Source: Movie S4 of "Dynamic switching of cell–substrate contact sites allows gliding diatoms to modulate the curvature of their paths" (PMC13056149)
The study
The authors track single cells of Craspedostauros australis, a pennate diatom with a rigid silica wall. It glides on surfaces using sticky strands secreted through slits in the wall (raphes), driven by an actomyosin system inside the cell. They ask what sets the shape of its paths.

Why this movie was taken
It follows one cell, also used to measure path curvature, speed and cell orientation, with its two ends tracked separately. The cell, from a monoclonal culture, glides in artificial seawater on a hydrophobic coated glass coverslip under even light, with no chemical gradient. It was filmed in brightfield with a 4x objective, 1 frame per second; contrast was inverted and the image made binary, so cells are bright on black. There is no fluorescent label. The magenta and cyan lines are the tracks of the two ends (which is front is not stated), drawn in full from the first frame; the circles are tracking-software overlays. Single panel. Printed clock 0 to 410 s; scale bar 50 µm.

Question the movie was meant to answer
How do the paths of the cell's front and back compare as it glides, and how is its long axis oriented relative to its direction of travel?

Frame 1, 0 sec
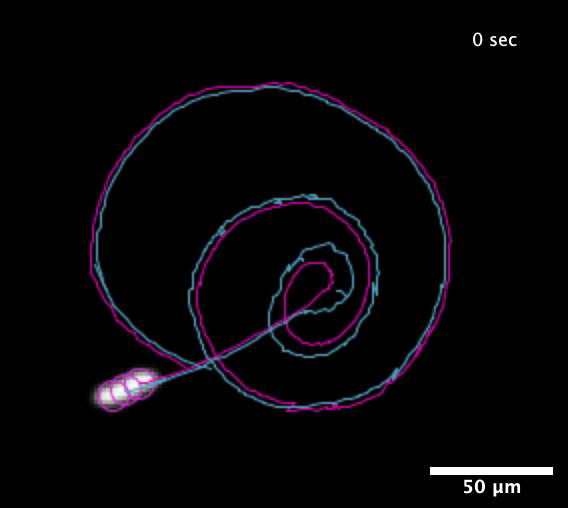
This is a single *Craspedostauros australis* cell, a rigid silica-walled rod about 25 µm long here; one frame cannot tell whether it is gliding or resting. The wall cannot bend, so the cell can steer only by turning its whole body. In this species three raphid-specific myosins move opposite to the cell's travel while it glides (PMC11420354), as expected if myosin runs along the actin bundles beneath each raphe and pulls secreted adhesive strands backward. This silhouette shows none of that machinery, only body position and orientation. With even light and no chemical gradient, any curvature is likely to come from the cell and its adhesion. The question is whether both ends follow one path, or whether the long axis tilts away from the direction of travel.

The cell now points along a nearly straight track leading away from it, so axis and path roughly agree. Because the tracks are drawn in full, they preview the rest: the straight stretch joins a tight loop, then progressively wider turns. The two ends nearly share a line on the straight stretch, but separate by several micrometres in the tight loop, which suggests a tilt that grows with turning. Their inner and outer order swaps in the widest turn; that could be a reversed tilt, or merely the two tracks exchanging ends. The small hook in one end's track may mark a pivot or reversal.

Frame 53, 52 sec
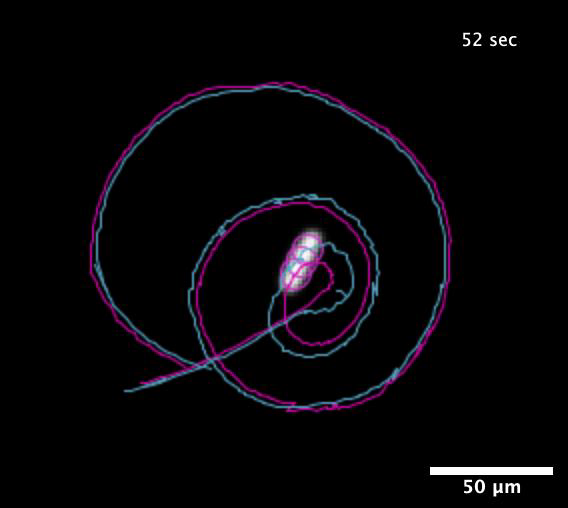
The cell glides nearly straight, halts abruptly, and then restarts as a pivot, with one end leading throughout. It runs at about 3.6 µm/s for 22 s, its long axis within about 6° of its path. From 23 to 28 s the centre moves less than 2 µm, so net myosin drive has failed or the strands have stuck fast. The body then swings 35° in three seconds and keeps turning, about 195° counterclockwise between 26 and 52 s, while the centre creeps at about 1.4 µm/s.

The pivot lies about 7 µm ahead of centre. From 26 to 35 s the leading end moves only about 9 µm while the trailing end sweeps about 24 µm; the rear then follows the wider outer loop. A passively towed rear would cut inside the front's path, so this one must be skidding outward, leaving the axis pointing some 45° inward from the direction of travel. Probably the front half keeps its grip while the rear half loses it, so off-centre raphe traction becomes rotation. In another cell of this study, interference reflection shows just this: one half leaves the glass and the cell stops running straight and spins around the half still in contact. The hook belongs to the trailing end's swing, and because front and rear do not exchange roles, a pivot fits better than a reversal.

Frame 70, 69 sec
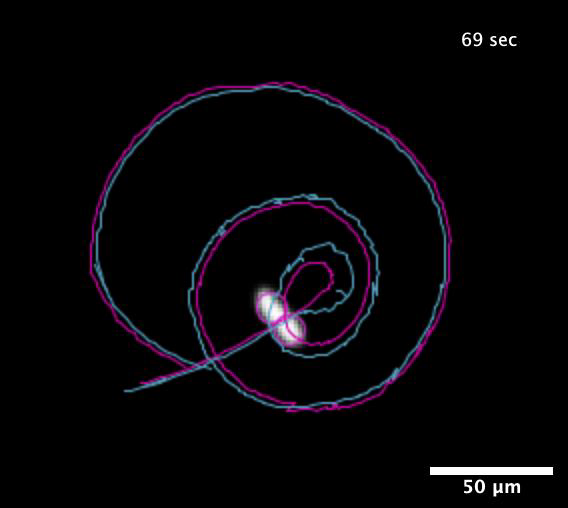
The cell has turned its near-stationary pivot into a travelling arc, with the same end still leading. It covers about 25 µm, one body length, in 17 s (about 1.5 µm/s). This is steady but less than half its speed on the straight stretch, so propulsion continues without having recovered.

The body turns counterclockwise by nearly 70°, slowly at first (about 3°/s) but at 5-8°/s in the last 4 s. Because speed changes much less than turning, steering and propulsion seem partly separable; probably the sideways balance of raphe traction shifts without much change in total myosin drive. The quickening comes just as the cell lies across its own straight-run path: the front tip crosses it at about 61 s and the centre is about to. Adhesive left there could be altering grip under the front half, but one coincidence cannot show it.

The front curves inward while the rear swings out to the wider path, so the long axis points some 20-30° inward of the body's direction of travel. That supports a firmer front hold and a skidding rear, although a rear raphe pushing unevenly sideways would look the same in this silhouette.

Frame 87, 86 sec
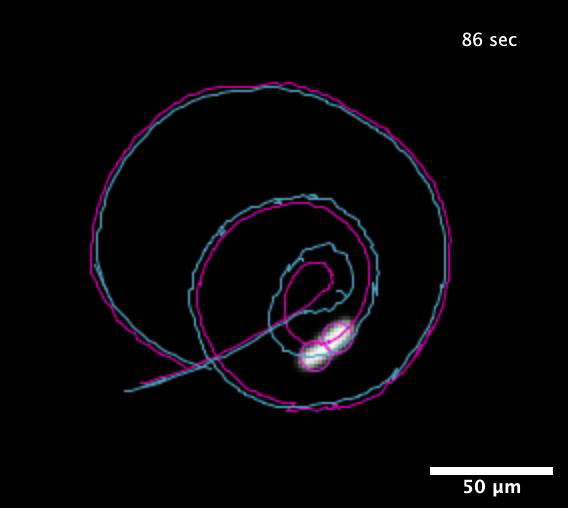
The cell keeps gliding in its arc with the same end leading, but its turn has passed its sharpest point and begun to relax. The body swings counterclockwise by another 90° or so: about 7°/s until 75 s, then about 4°/s. Speed stays near 1.5 µm/s, so the turning radius of the body centre opens from roughly 14 to 20 µm. Turning now falls, as it earlier rose, with little change in speed, strengthening the idea that rotation and propulsion are partly separable. Probably the sideways imbalance in raphe traction is easing while net myosin drive holds.

The fastest turning coincides with the cell's centre crossing its own straight-run path (70 s), and the turn relaxes once the rear has cleared it (about 74 s). Old adhesive under the cell may therefore have helped the turn, although the timing could be chance.

The rear still covers the longer, outer path, and the long axis points roughly 25-40° inward of the body's travel. For a rigid rod on this curve, that tilt places the point that does not skid about 8 µm ahead of the centre, supporting a grip near the front. If this grip stays put, the tilt should shrink as the path widens.

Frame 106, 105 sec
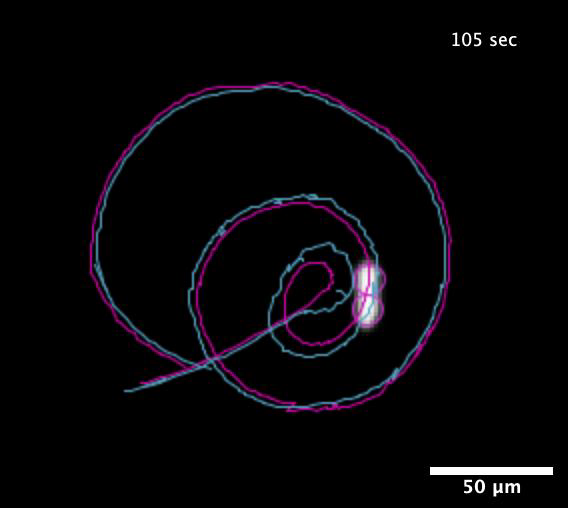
The cell is straightening its course without speeding up. It glides about 28 µm with the same end leading, still near 1.5 µm/s, while its body turns counterclockwise by only about 50°. Turning falls from roughly 3°/s in the first half to 2°/s in the second, so the centre's turning radius averages just over 30 µm, up from about 20 µm. Because speed stays low as the curve opens, the tight turn alone cannot explain the earlier slowing; net myosin drive or drag on the adhesive strands has probably stayed different from that on the straight run.

The rear still runs outside the front, but their tracks draw closer, and the long axis now points only about 15° inward of travel. This fits the expected fall in tilt: the estimated non-skidding point remains roughly 8 µm ahead of centre. A persistent front hold could thus explain the alignment without the rear gripping anew, although silhouettes cannot show the strands. What weakens the turn itself is still unknown; fading sideways raphe traction is one possibility.

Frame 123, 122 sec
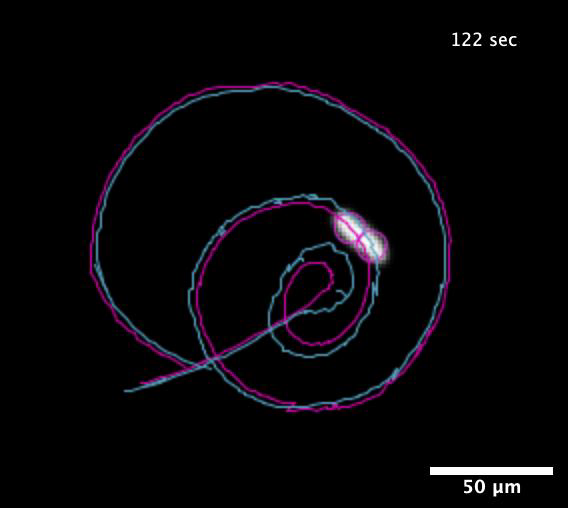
The cell has stopped straightening and now holds a nearly constant arc, with the same end leading. It covers about 25 µm in 17 s, still near 1.5 µm/s, while its body turns counterclockwise by about 45°. That is 2.5–3°/s, slightly above the rate just before but within measurement error, so the centre's turning radius stays close to 32 µm. The sideways imbalance in raphe traction has therefore probably settled at a lasting bias rather than fading away. Net myosin drive, set against drag on the adhesive strands, also appears balanced, with no return to the faster straight-run speed.

The front still takes the inner path and the rear runs about 3 µm outside it, so the long axis points about 15° inward of travel on average. With the radius unchanged the tilt is unchanged too, as a fixed non-skidding point about 8 µm ahead of centre predicts. This supports persistent front-weighted grip, although sideways push from a rear raphe could still produce the same motion.

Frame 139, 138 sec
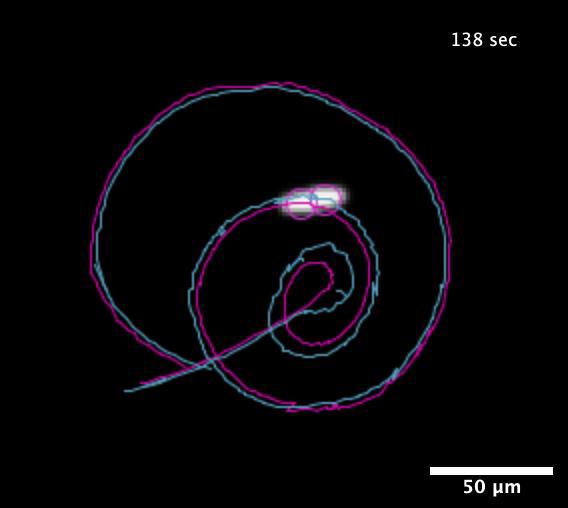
The cell keeps circling with the same end leading, and its slow gliding state has now lasted well over a minute. It covers about 25 µm in 16 s (1.6 µm/s) while its body turns counterclockwise by about 50°. The centre's turning radius is therefore about 29 µm, essentially unchanged, and the sideways bias in raphe traction persists. With even light and no chemical gradient, this bias probably arises in the cell or its adhesion.

The rear still travels outside the front, by about 4-5 µm, and the long axis points some 15-20° inward of travel, as front-weighted grip predicts. The balance of drive and drag is less steady at the end: speed falls from about 1.7 to 1.1 µm/s over the last 5 s or so, while turning first rises slightly, from about 3 to 3.7°/s, before it too drops. A brief rise in strand drag under the front half, or a dip in myosin drive, could explain this.

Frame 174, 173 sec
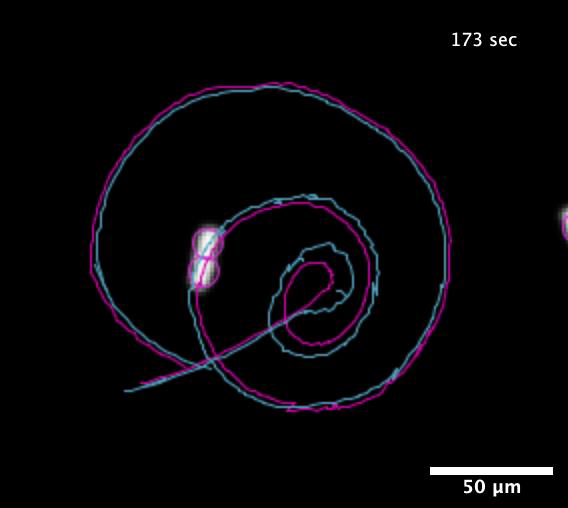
The cell slows briefly and then glides on along a wider arc, with the same end leading. Until about 144 s it moves at only about 1.0 µm/s and its body barely rotates (about 1.2-1.5°/s); speed then recovers to 1.6-1.7 µm/s with a fairly even 2-2.5°/s turn. Drive and turning fall together in this dip, unlike the earlier changes in which turning varied alone, so a short rise in strand drag or loss of myosin drive is more likely than a change in steering.

Over the whole 35 s the cell covers about 53 µm while its body turns counterclockwise by about 70°, and the centre's turning radius widens from about 30 to 43 µm. After the dip, speed is as high as before but the turn is weaker, so the sideways bias in raphe traction has probably declined. My earlier view that this bias had settled now looks wrong: it was a plateau lasting about half a minute.

The rear still runs 3-4 µm outside the front, and the axis points about 13-14° inward of travel, less than on the tighter arc. This fits continued front-weighted grip.

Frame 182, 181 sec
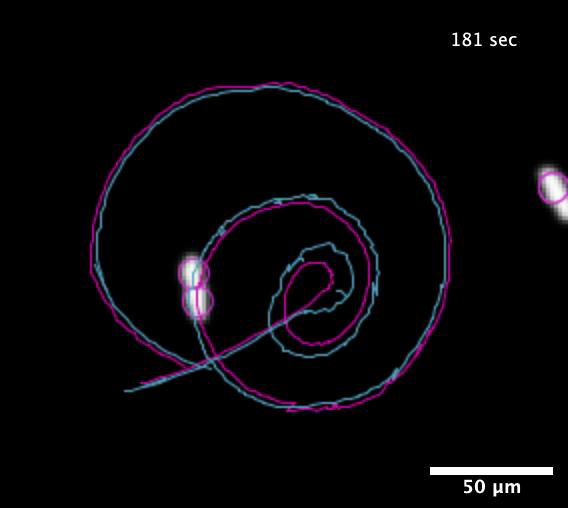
The tracked cell holds its slow, broad counterclockwise arc with the same end leading. It covers about 13 µm in 8 s (1.6 µm/s) while its body turns roughly 15–20°, giving a turning radius still near 40–45 µm. Net myosin drive and the weakened sideways bias in raphe traction therefore look steady over this short interval.

The long axis points about 15–20° inward of travel and the rear still runs outside the front. A non-skidding point fixed 8 µm ahead of centre would predict only about 11° on so wide an arc. The grip may lie closer to the front tip than I suggested, or shift during turning, though the difference is near measurement error.

A second cell enters about 145 µm away, gliding roughly along its own axis at perhaps 2–2.5 µm/s. Because it moves faster in the same seawater, the tracked cell's slowness probably reflects its own drive or adhesion, although the two may meet different local surface conditions.

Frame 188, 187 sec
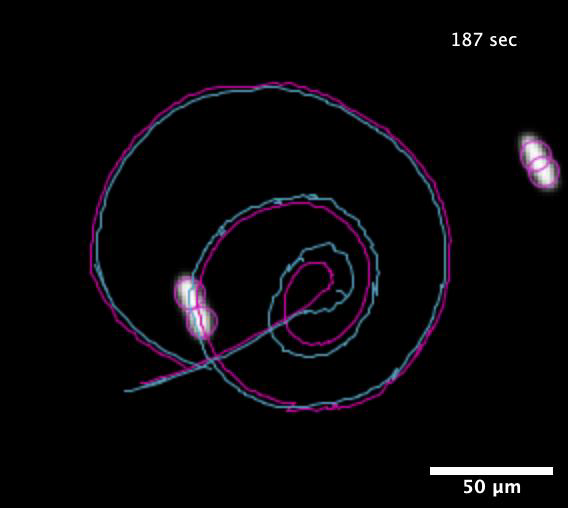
The tracked cell still holds its broad counterclockwise arc, with the same end leading. It covers about 8 µm in 6 s (1.3 µm/s, not clearly slower than before) while its body turns about 13°, a turning radius of 30-40 µm. Net myosin drive and the weakened sideways bias in raphe traction therefore look unchanged.

The two ends behave differently: the front advances nearly along the long axis, while the rear slides outward at about 30° to it. The body as a whole travels about 15° off its axis. This puts the non-skidding point 8-10 µm ahead of centre, within the front half, where the earlier arcs also placed it.

The second cell, now fully in view and of similar length, glides at about 2.2 µm/s on a nearly straight course, within about 5° of its axis. Tilt therefore probably accompanies turning, rather than all gliding.

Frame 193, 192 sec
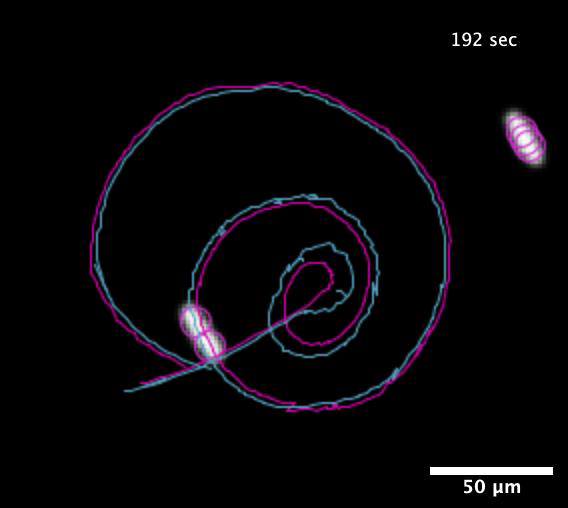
The tracked cell appears to be picking up speed while its turn weakens, with the same end leading. It covers 10-11 µm in 5 s (about 2.1 µm/s, against 1.3-1.6 before), while its body turns only 7-10°. The turning radius therefore opens to roughly 60-85 µm. The steps are uneven, so the exact gain is uncertain, but this probably reflects stronger net myosin drive or less adhesive drag as sideways raphe traction fades. If it lasts, drive and turning are less separable than I proposed.

The front still moves along the long axis while the rear slides outward at about 20°. Overall tilt falls to about 10°, as a non-skidding point 11-12 µm ahead of centre predicts on this wider arc.

The second cell stays nearly straight at about 2.2 µm/s, so the speed difference has largely closed. The tracked cell's front now reaches its own early path; any effect of leftover adhesive there would show only later.

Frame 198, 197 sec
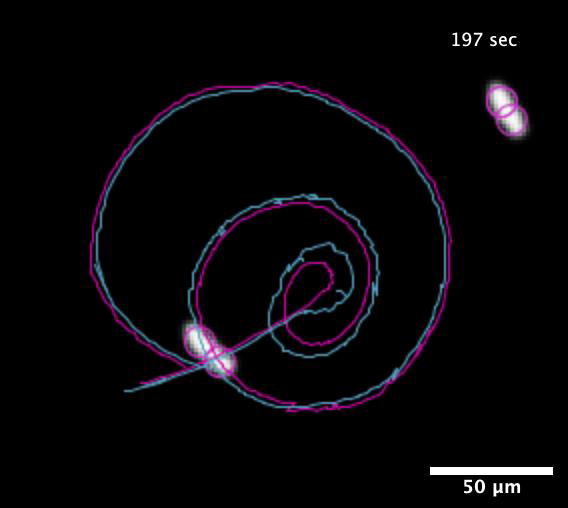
The tracked cell is back at its slower, curving glide with the same end leading, so the faster motion in my previous note was a surge of only about 5 s, not a lasting rise in drive. The cell covers 7-8 µm in 5 s (about 1.5 µm/s on average, but falling from 2.2 to 1.1-1.2) while its body turns counterclockwise by 11-12°, bringing the turning radius back to about 35-40 µm. Sideways raphe traction is therefore probably near its earlier level.

The front again advances close to the long axis while the rear slides outward at roughly 25-30° to it, consistent with a firmer hold near the front tip.

The cell slows as its front half crosses its own early path, though its course is not deflected. Old adhesive could be adding drag there, but the cell slowed as much near 140 s without any such crossing, so the link is weak.

The second cell keeps an almost straight course within about 5° of its axis at roughly 2.7 µm/s. The speed gap has reopened, which again suggests a difference in drive or adhesion between the cells.

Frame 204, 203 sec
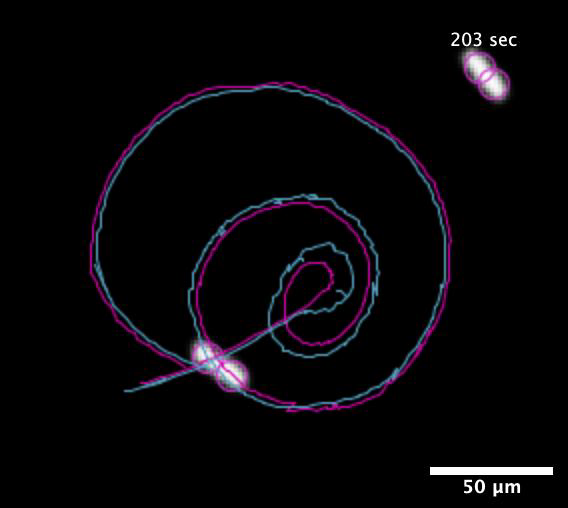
The tracked cell keeps gliding slowly with the same end leading and its turn is essentially unchanged. It covers 7-8 µm in 6 s (1.2-1.3 µm/s) while its body turns counterclockwise by about 9-11°, a turning radius of 40-50 µm. Speed and rotation are both a little below average, so net drive has dipped, or drag risen, rather than the steering bias alone.

Its middle now passes over its own early path without a stop or kink, but this stretch is among the slowest of the arc. Slight extra drag from old adhesive would fit, although similar dips occur on fresh ground. The rear again slides outward at 25-30° to the axis and the front at about 5°, consistent with front-weighted grip.

The second cell still glides at about 2.7 µm/s, but its axis swings about 8° counterclockwise. It may be starting a gentle turn of the same handedness; a longer record is needed to tell.

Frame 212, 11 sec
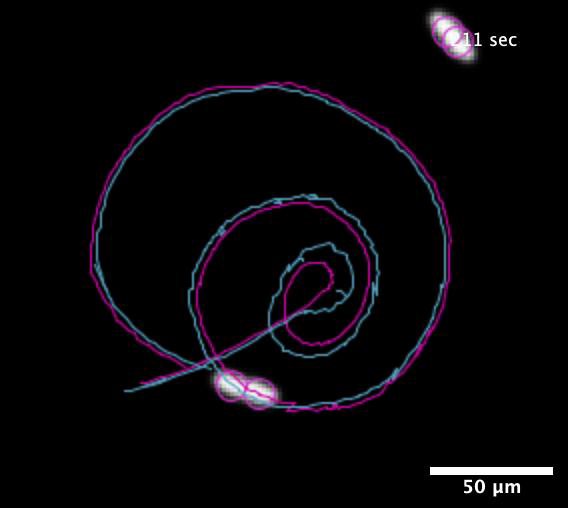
The tracked cell turns steadily with the same end leading and regains speed. It covers about 14 µm in 8 s (1.8 µm/s) while its body swings about 20° counterclockwise, a turning radius of 40-45 µm. Averaged since 181 s, the radius is also 40-45 µm, so sideways raphe traction has probably held at this weaker level rather than continuing to fade.

The front advances within about 5° of the long axis while the rear slides outward at 25-30°. The body's tilt of about 14° puts the non-skidding point some 10 µm ahead of centre, again consistent with a hold near the front tip.

The whole cell has now cleared its own early path. It slowed to about 1.2 µm/s while the front half and middle crossed and sped up once the rear was over, so old adhesive there may have added drag, but it neither trapped nor redirected the cell.

The second cell moves at about 2.5 µm/s and does keep swinging: its axis has turned 10-12° counterclockwise over the last 25 s and its course has bent with it. This is a very gentle turn (about 0.4°/s, against 2°/s in the tracked cell), with the axis still close to the path.

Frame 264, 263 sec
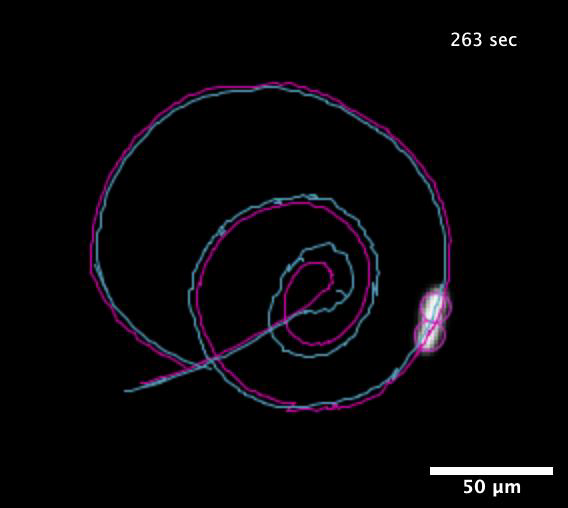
The tracked cell keeps gliding counterclockwise with the same end leading, on a wider arc and perhaps slightly faster. From 211 to 263 s it covers about 90 µm (1.7-1.8 µm/s, nearer 1.9 over the last 17 s) while its body turns about 95°, giving a radius of roughly 55 µm, up from about 45. Sideways raphe traction is therefore probably weakening again rather than holding. The gain in speed is too small to establish a rise in net myosin drive.

The rear still runs about 3 µm outside the front, and the axis points about 11-12° inward of travel. This puts the non-skidding point some 11 µm ahead of centre, so the smaller tilt fits the wider arc with front-weighted grip unchanged.

The swap in the inner-outer order of the track lines comes from the two tracks exchanging ends near 220 s, when first one end and then the other briefly went undetected; the cell neither reverses nor flips its tilt.

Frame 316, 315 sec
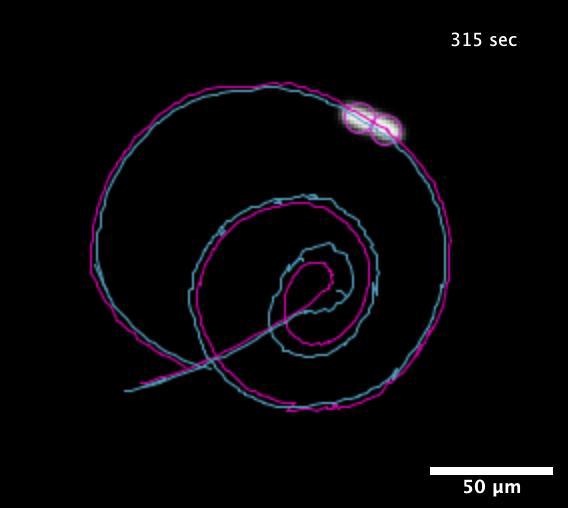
The cell keeps unwinding its counterclockwise path with the same end leading, and its turn weakens further while its mean speed holds. It covers about 91 µm in 52 s (1.75 µm/s) while its body turns only 75-80°, so the turning radius opens from roughly 55 to 65-70 µm. The slight speed gain I raised last time has not continued. Sideways raphe traction is therefore probably still fading while average net myosin drive stays balanced against drag, again suggesting that steering and propulsion are partly separable.

The cell slows to about 1.2 µm/s between 289 and 298 s, then returns to nearly 2 µm/s without losing its turn. A brief rise in strand drag or dip in drive could explain this.

The rear now runs only 1-2 µm outside the front, and the axis points about 10-12° inward of travel. That places the non-skidding point 12-13 µm ahead of centre, effectively at the front tip. Within error this matches the earlier estimate, so the front-weighted hold probably persists.

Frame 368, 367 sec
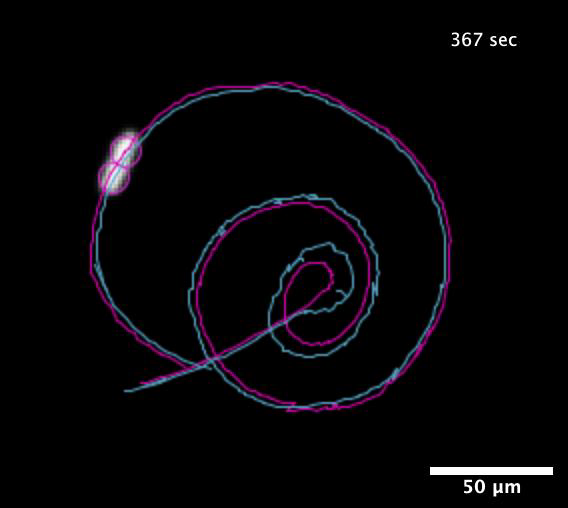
The cell glides faster while still turning counterclockwise, with the same end leading. It covers about 116 µm in 52 s (2.2 µm/s, against 1.75 before), reaching about 2.4 µm/s from 341 s onward. Net myosin drive has probably risen, or drag on the adhesive strands has fallen, though the cell is still slower than on its first straight run.

The body turns about 90°, so the radius averages near 73 µm, only slightly wider than before. Turning is slow until 341 s (about 1.4°/s, a radius near 85-90 µm), then about 2.1°/s, and the arc tightens to roughly 65 µm just as speed rises. My view that sideways traction was still fading therefore holds only for the first half; afterwards extra drive is probably also producing extra turning, so propulsion and steering look more coupled here.

The rear still runs 2-3 µm outside the front, with the axis about 10° inward of travel. This again places the non-skidding point near the front tip, so the front-weighted hold probably persists at higher speed.

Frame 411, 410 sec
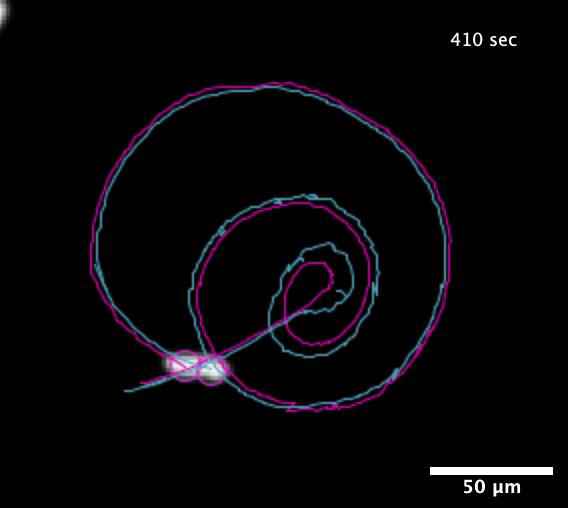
The cell keeps its faster glide and its counterclockwise turn, with the same end leading to the end of the record. It covers about 105 µm in 43 s (2.4 µm/s), so the higher net myosin drive or lower strand drag has lasted. The body turns about 105°, giving a mean radius near 57 µm. The arc tightens to about 50 µm until 388 s, then relaxes to about 60-65 µm, without a matching change in speed. Sideways raphe traction therefore probably rises and falls independently of drive here, which weakens the coupling I suggested last time. The path also did not simply keep unwinding.

The rear still runs about 3 µm outside the front, with the axis about 11° inward of travel and the non-skidding point near the front tip. Front-weighted hold fits throughout, though an outward push from the rear raphe remains possible.

The cell finishes lying across its own early paths. Its front half crosses the straight-run path from about 404 s with no kink and no loss of speed, so any drag from old adhesive there is not consistent from one crossing to the next; the rear half has not yet crossed.

